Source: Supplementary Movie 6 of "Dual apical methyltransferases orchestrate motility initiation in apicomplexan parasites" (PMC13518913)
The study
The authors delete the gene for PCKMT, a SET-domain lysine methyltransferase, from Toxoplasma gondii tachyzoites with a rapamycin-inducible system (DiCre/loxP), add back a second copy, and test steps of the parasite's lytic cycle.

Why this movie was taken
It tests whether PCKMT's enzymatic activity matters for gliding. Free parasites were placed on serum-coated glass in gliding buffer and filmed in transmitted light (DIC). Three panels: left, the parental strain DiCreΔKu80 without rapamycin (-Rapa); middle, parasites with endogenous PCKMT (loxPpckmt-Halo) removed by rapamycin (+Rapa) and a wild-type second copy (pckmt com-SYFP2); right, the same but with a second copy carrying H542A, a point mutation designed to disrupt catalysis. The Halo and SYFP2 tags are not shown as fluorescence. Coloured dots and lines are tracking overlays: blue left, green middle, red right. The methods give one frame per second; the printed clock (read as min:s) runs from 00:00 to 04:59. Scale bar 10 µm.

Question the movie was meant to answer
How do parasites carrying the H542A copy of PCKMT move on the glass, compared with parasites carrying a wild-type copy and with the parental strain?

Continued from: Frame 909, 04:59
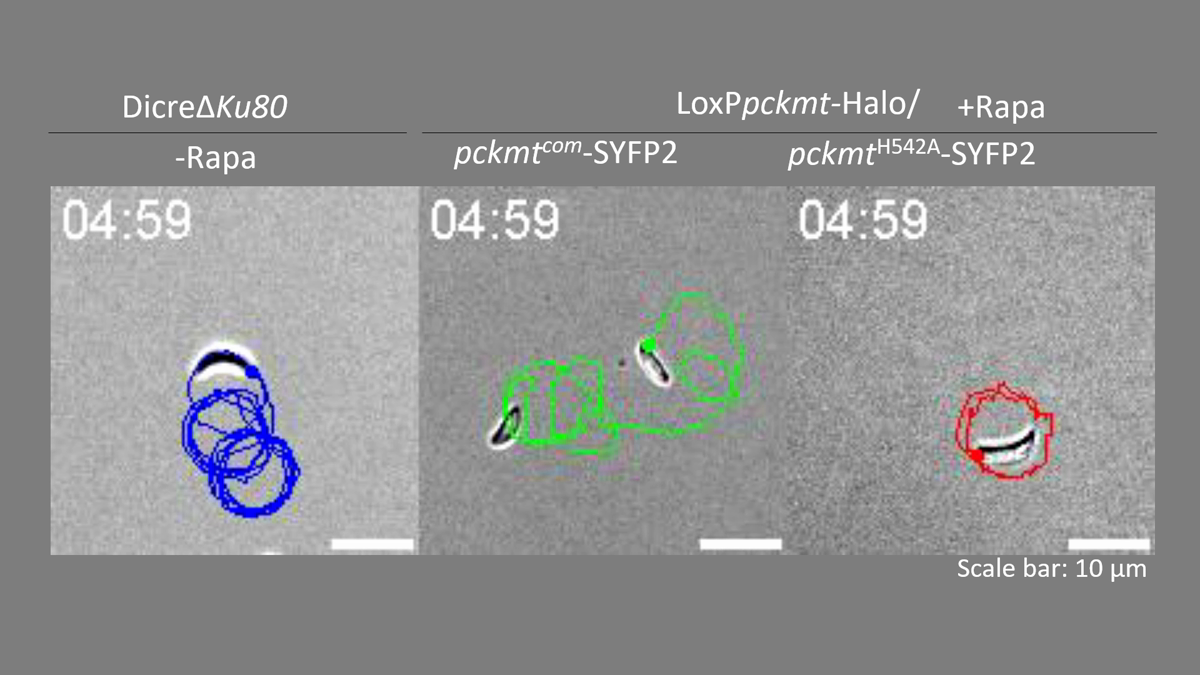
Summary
Tachyzoites glide when secreted adhesins grip the substrate and the actin–myosin A motor beneath the plasma membrane drives them rearward (known from other work). The parental parasite engaged this system at once. It circled counterclockwise at about 1–1.7 µm/s, moved to a neighbouring loop around 02:19–02:28, stayed on it until about 04:26, and reached a third arc by the end. It made about thirteen turns, with slow phases of several seconds between.

The complemented parasite averaged about 0.5 µm/s and moved differently. Its front repeatedly leaned clockwise, lifted, and flipped back counterclockwise (00:06, 00:22, 02:31, 03:16), the sequence described for helical gliding (PMC3906025). It slowed to about 0.3 µm/s from 02:33 to 03:04, then left its site and formed new loops.

The H542A parasite kept its crescent shape, its direction and a circle of similar size, but moved in weak pushes between long rests, mostly at 0.1–0.2 µm/s. Its first lap took over four minutes. It then held 0.4–0.9 µm/s between 04:45 and 04:57 and finished about one and a half laps.

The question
The H542A parasite can glide, but far less efficiently. By 01:04 its rear has traced a short arc while the parental parasite has circled repeatedly and the complemented one has drawn a wide loop. At 02:41 and 03:48 it is still closing its first circle. Over the movie it travels roughly 50 µm, against about 160 µm for the complemented parasite and about 400 µm for the parental one.

The movie answers partly. The contrast is clear and suggests that PCKMT catalysis supports speed and persistence, not polarity or turning. In the study's companion gliding movie, a parasite lacking PCKMT also circles a little over once and then stops, and two others barely move, so H542A resembles incomplete or absent function. But this movie tracks one cell per strain, the cells use different gliding modes, and it shows neither mutant-protein expression nor loss of enzymatic activity. The late run also overlaps complemented speeds.

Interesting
First, the H542A and parental circles are both about 10 µm across despite a large speed difference, and the parental radius (4.8 µm) persists when it changes loops. Cell-body curvature, rather than motor output, probably sets the path in circular gliding; the complemented loops, built from flips, vary from about 3 to 6 µm in radius. I am moderately sure; measuring radius against speed and body curvature in many circling cells would test it.

Second, H542A stalls repeatedly yet later accelerates. Its motor may be recruited intermittently, or its adhesins released slowly. Loss of another apical protein, Pcr2, gives spasmodic movement although adhesin secretion and actomyosin activity persist (PMC9436145), so poor coupling is a third possibility. I am fairly sure of the pattern but unsure of the cause. Calcium imaging, ionophore stimulation, microneme-secretion assays and interference-reflection imaging of contacts could separate these.

Third, the complemented parasite is slower than the parental one, but it glides mostly helically while the other two mostly circle. In the companion movie a control with intact PCKMT shows the same lean, lift and flip, so this need not mean incomplete rescue. My confidence is moderate. Scoring modes and speeds across many parasites, with SYFP2 levels measured in both complemented lines, would show whether expression explains any remaining difference.

